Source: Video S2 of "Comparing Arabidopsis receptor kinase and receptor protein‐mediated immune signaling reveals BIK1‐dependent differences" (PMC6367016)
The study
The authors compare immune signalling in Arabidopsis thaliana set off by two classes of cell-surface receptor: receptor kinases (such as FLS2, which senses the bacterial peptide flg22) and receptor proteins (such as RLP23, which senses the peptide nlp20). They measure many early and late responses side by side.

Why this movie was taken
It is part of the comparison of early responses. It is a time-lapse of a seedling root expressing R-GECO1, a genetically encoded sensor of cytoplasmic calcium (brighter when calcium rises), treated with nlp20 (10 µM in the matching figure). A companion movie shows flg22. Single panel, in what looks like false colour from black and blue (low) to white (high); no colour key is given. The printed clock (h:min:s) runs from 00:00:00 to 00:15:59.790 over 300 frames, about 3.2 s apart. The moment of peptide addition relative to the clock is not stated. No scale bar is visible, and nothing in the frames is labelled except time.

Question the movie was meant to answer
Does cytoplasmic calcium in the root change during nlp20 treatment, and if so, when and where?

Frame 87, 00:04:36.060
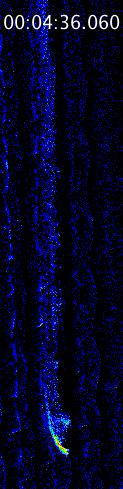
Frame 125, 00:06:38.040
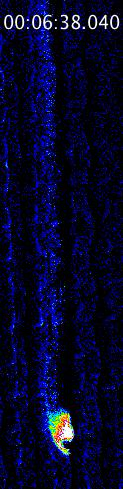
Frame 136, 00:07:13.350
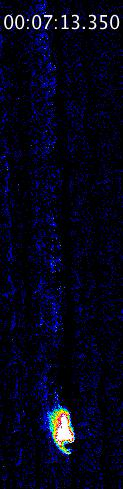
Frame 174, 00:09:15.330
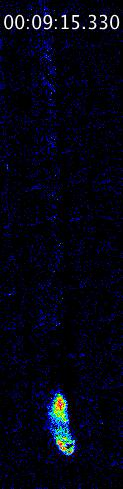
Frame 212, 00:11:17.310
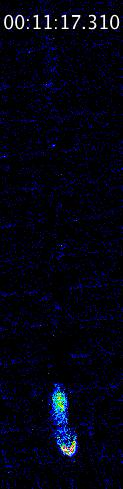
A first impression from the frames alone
The nlp20 root raises calcium in the tip region that stays dark in the flg22 root. Frames: R-GECO1 rises strongly only near the tip, creeps shootward, stops by about 10:00 and fades by about 14:00, while the elongation zone and mature shaft show no wave. Earlier notes: the flg22 companion root starts in the probable elongation zone, spreads up the shaft and leaves the meristem dark. Established knowledge: RLP23 signals through SOBIR1 and BAK1, whereas FLS2 carries its own kinase. Inference: the two receptor classes may be competent in nearly complementary root zones, set by receptor, adaptor or channel abundance. With one root per peptide and no mock treatment, root-to-root variation or uneven peptide delivery could give the same pattern.

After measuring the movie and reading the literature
Two immune peptides trigger different root-tip zones
A root given the microbial peptide nlp20 raises calcium only near its dividing tip, whereas a root given flg22 responds higher up and leaves the tip interior dark; the source paper already reports and counts this difference.

What could not be tested comes first: no mock calcium trace, no receptor-mutant root and no root given both peptides is available, so the cause of the pattern is untested.

The pattern itself is real. In the one nlp20 movie, calcium rises near the tip. The region 25-35 pixels from the tip leaves baseline at about 286 s and peaks at about 430 s. The rise spreads shootward to 65 pixels by about 565 s and stops, and it also spreads toward the tip, which the first reader missed. It is gone by about 840 s. The tip interior rises from 0.08 to 0.93 while the flanks stay dark, and registration that recovers imposed shifts finds almost none during the rise.

Two measurements narrow the claim. The nlp20 shaft shows no wave, but it sinks to the display floor after about frame 150, so only the first eight minutes are a sound negative. In the one flg22 movie a strong wave starts 175-235 pixels from the tip. Its tip is flat at 35-55 pixels but rises weakly at 65-95. The two domains therefore meet near 65-75 pixels, with little gap.

The source paper reports all this. Its text places nlp20 calcium exclusively in the meristem and flg22 calcium mostly in the elongation zone. Figure 1b shows 33 nlp20 roots starting near 0.1 mm and 21 flg22 roots near 0.7 mm, with no overlap. Figure S2 plots both kymographs, including two-way spread and borders near 0.3 and 0.35 mm. The replicates and full medium exchange make chance roots or uneven delivery unlikely. A mock treatment is mentioned, but I found no mock result.

The reader's explanation, zones of competence set by receptor, adaptor or channel, is inference. The flg22 half fits an FLS2 promoter silent in the meristem (PMC4246182). Against a simple receptor map, nlp20 and flg22 switched on immune reporter genes in very similar root zones after 6 h (PMC7042715). Calcium and gene activation may be uncoupled in space, or the assays may differ in dose, time and sensitivity. Two peptides also cannot stand for two whole receptor classes.

Verdict: a real difference between two peptides, already described, counted and plotted in the source. Only its cause is open, so interest as a new finding is low.

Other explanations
1. Root-to-root variation: about 2%. For: one filmed root per peptide. Against: 33 and 21 roots, no overlap.
2. Uneven peptide delivery: about 3%. For: addition is not visible. Against: the whole medium was exchanged; it would have to track peptide identity over 54 roots.
3. Motion, focus or normalisation artefact for the blob: under 3%. For: tip arc and mesh ghosts show movement, and the late frames could not be registered (correlation 0.28 or below). Against: during the rise (frames 85-175) registration finds shifts of 0.1 px or less, and it recovers imposed shifts of 0.5-2 px; flanks do not brighten.
4. Response to the medium change: about 5%. For: no mock trace shown. Against: minutes-long delay and different zones for two peptides delivered alike.
5. Same receptor competence, with channels, pumps, SOBIR1 or BIK1 setting the calcium zone: open, about 45% as the main reason. For: overlapping reporter genes. Against: no direct test found.

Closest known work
Nearest: PMC6367016 (source, opened): the same result, with replicates and kymographs. Nothing about the location is left as new; only the cause is open.
PMC7042715 (Zhou et al. 2020, passages opened): immune reporter genes confined to root cap and transition/elongation zone; nlp20 and flg22 very similar at 6 h, 1 µM; RLP23 reporter rises near damage. Differs: gene reporters, not calcium.
PMC4246182 (Beck et al. 2014, passages opened): FLS2 promoter absent from the meristem. Fits the flg22 tip; no nlp20 found.
PMC5626561 (Poncini et al. 2017, passages opened): root-zone reporter responses to flg22, chitin and AtPep1; no nlp20 in passages read.
PMC10286661 (passages opened): extracellular ATP calcium rise starting in the first apical millimetre and spreading as a wave; different stimulus.
Keinath et al. 2015 (flg22 R-GECO1): not opened, known from its citation in the source.

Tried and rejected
Nlp20 shaft wave: none to about frame 150; later frames too dark to judge. Fully dark flg22 tip: narrowed, since 65-95 px rises weakly. Tip arc as part of the response: rejected, it precedes and outlasts the transient. Drift as cause of the blob: rejected for frames 85-175, with a working positive control; late epochs not registrable. Absolute scale from the 100 µm mesh: thread width unknown, so only relative scale was used (mesh rows about 34 px apart in both). Ten literature searches found no other nlp20 root calcium study, covering only titles and abstracts of open papers.

